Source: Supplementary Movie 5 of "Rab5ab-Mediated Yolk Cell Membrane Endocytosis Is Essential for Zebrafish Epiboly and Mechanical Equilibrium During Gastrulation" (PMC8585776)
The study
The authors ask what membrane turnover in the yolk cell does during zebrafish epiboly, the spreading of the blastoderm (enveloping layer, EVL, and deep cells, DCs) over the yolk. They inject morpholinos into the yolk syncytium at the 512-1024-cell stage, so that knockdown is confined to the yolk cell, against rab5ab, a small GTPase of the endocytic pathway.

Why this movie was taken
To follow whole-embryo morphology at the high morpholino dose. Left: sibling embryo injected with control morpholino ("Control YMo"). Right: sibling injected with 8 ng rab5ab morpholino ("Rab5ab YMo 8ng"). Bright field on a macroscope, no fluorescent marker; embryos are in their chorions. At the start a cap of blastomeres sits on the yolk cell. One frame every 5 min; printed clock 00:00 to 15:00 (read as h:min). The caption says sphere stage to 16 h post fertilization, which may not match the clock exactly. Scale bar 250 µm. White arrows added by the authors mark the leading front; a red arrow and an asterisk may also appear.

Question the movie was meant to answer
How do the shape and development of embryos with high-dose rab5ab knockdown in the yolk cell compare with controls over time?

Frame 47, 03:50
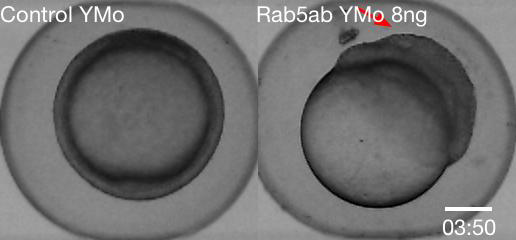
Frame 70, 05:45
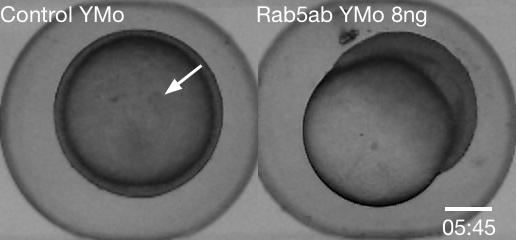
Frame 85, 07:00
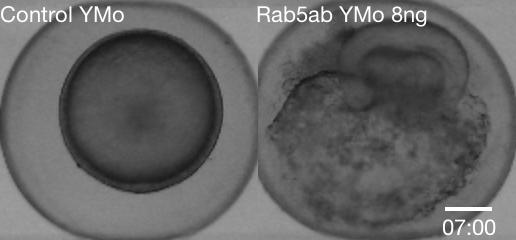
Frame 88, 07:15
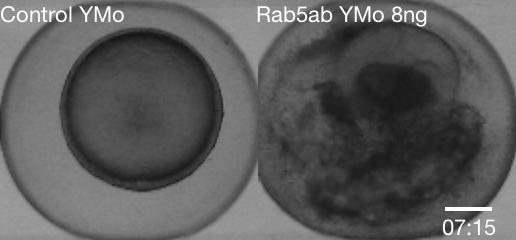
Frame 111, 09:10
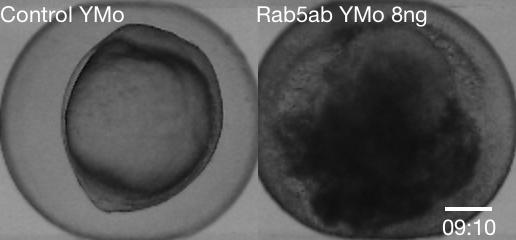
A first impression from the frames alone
The yolk first surges into the cap with a late burst of margin advance, then reverses within about one frame. Seen: after hours of near stall, from about 05:50 yolk moves into the cap, cap tissue thins, and the margin opposite the furrow slides down the yolk flank (06:00). After 06:10 this margin snaps back animalward and yolk is expelled through a narrowed neck. The fastest epiboly-like movement of this embryo therefore comes minutes before its collapse. Inference: an uneven contractile ring slips over a yolk surface that resists, stores elastic energy, then loses its anchorage on one side. A simple steady purse string would not predict the initial inward yolk flow. Alternatives: a small yolk leak lowering pressure first, or relaxation of the cap drawing yolk in.

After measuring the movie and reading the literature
Stalled embryo surges past halfway, then bursts
In one zebrafish embryo whose yolk cell had lost much of a membrane-recycling protein, the nearly stalled cell sheet suddenly spread past the halfway line for about 25 minutes as yolk pushed into the cap, then sprang back within five minutes before the yolk burst.

What cannot be settled comes first: no contractile, membrane or calcium marker was imaged in this embryo, frames are 5 min apart, and the stall-surge-reversal sequence is seen in one of two high-dose embryos. The cause is therefore open.

The observation itself is sound. After more than an hour of creeping at about 0.5 um/min near 48% of embryo length, both visible edges of the blastoderm moved vegetally by about 165-185 um between 05:45 and 06:10, reaching 64% of embryo length. Yolk rose into the cap, which thinned to about half. Within the next 5 min the edge opposite the furrow sprang back about 260 um and the furrow side about 90 um. The edges turned in opposite directions and nearby debris hardly moved, so this is not tilt. The first reader was too narrow in placing the advance only opposite the furrow.

The neck, steady at 818 um for 35 min, narrowed through the surge and the reversal to 602 um. I read this as a ring closing just past the equator, which would push yolk into the cap, followed by a one-sided slip. But a ring sliding past the equator narrows passively, and a released blastoderm may round up. The paper also reports weak margin actin and myosin and lower cortical tension, although not in high-dose embryos about to burst. Estimated volume dips about 3% during the surge, just below all earlier listed values. A small early leak is therefore a live rival, although projected area did not fall and roughening appears only after the reversal.

The second high-dose embryo, a two-photon section, also recoils at its burst, by about 50 degrees. It was not stalled beforehand, and its margin did not advance during the sudden yolk movement; faster advance came later. Two medium-dose embryos neither burst nor recoil by eye, but tracking in Video 4 failed.

The source paper reports arrest, a constriction and bursting in 36 high-dose embryos, and says they never pass 50% or thin. Its printed frames skip the surge. Constriction at half coverage within 20-30 min followed by bursting is known from betty boop mutants, and early ring contraction from Nrz loss. What may be new is the overshoot with yolk inflow and thinning, then recoil, in one embryo. It is a new case of a known kind, and needs fast imaging of many embryos before it says anything about what endocytosis does.

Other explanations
(1) Yolk cortex weakens or leaks first and shape follows, about 30%. For: about 3% fall in estimated volume at f72-74; a leak facing away would be missed; weak cortex in the paper. Against: projected area rises; roughening seen only at f77. In betty boop, hypertonic medium stopped the burst but not the constriction, but that is another mutant.
(2) Cap relaxes or the space marked by the asterisk collapses and draws yolk in, about 20%. For: yolk fills the cap's right side first at f70-72; cap thins; in Video 9 yolk moves suddenly without margin advance. Against: the neck indents from outside in the same frames.
(3) Whole-embryo tilt or drift, under 3%: margins turn in opposite directions, debris still.
(4) Toxicity or dying as the upstream trigger: not excluded, and compatible with all of the above.

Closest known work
Nearest: PMC2652113 (opened), betty boop/MAPKAPK2. Same: margin constricts at 50% epiboly within 20-30 min, the yolk bursts, the defect lies in the yolk cell, and in hypertonic medium the blastoderm pinches off. Differs: endocytosis normal; arrest of vegetalward movement was considered and set aside as the cause. Left as new: a vegetal advance with yolk inflow and cap thinning after a stall, then recoil, in one embryo. Its videos were not viewed, so it may be visible there.
PMC4632309 (opened): Nrz loss, calcium release, premature ring contraction that squeezes the embryo; no surge described in passages read.
PMC12912265 (opened): camsap2a mutants resemble rab5ab YMOs, ring under less tension; no burst or surge in passages read.
PMC8585776 (source): burst and constriction only.

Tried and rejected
Withdrawn from my first version: that the surge repeats in weaker form in Video 9, that medium-dose absence was measured (only frame differences; tracking failed), and that the volume dip lay within earlier drift. Optical flow and the template matching of a check were not used (the debris template missed the debris). Volumes after f76 are unreliable. Medium-dose slopes in Video 9 for f50-97 jumped between bands. No micrometre speeds for Video 9, because its bar is captioned 100 um in the movie and 200 um in Supp Fig 3. PIV arrows cover Video 9, so its image-difference jump reflects arrows as well as tissue. Tilt and splice tested and rejected.

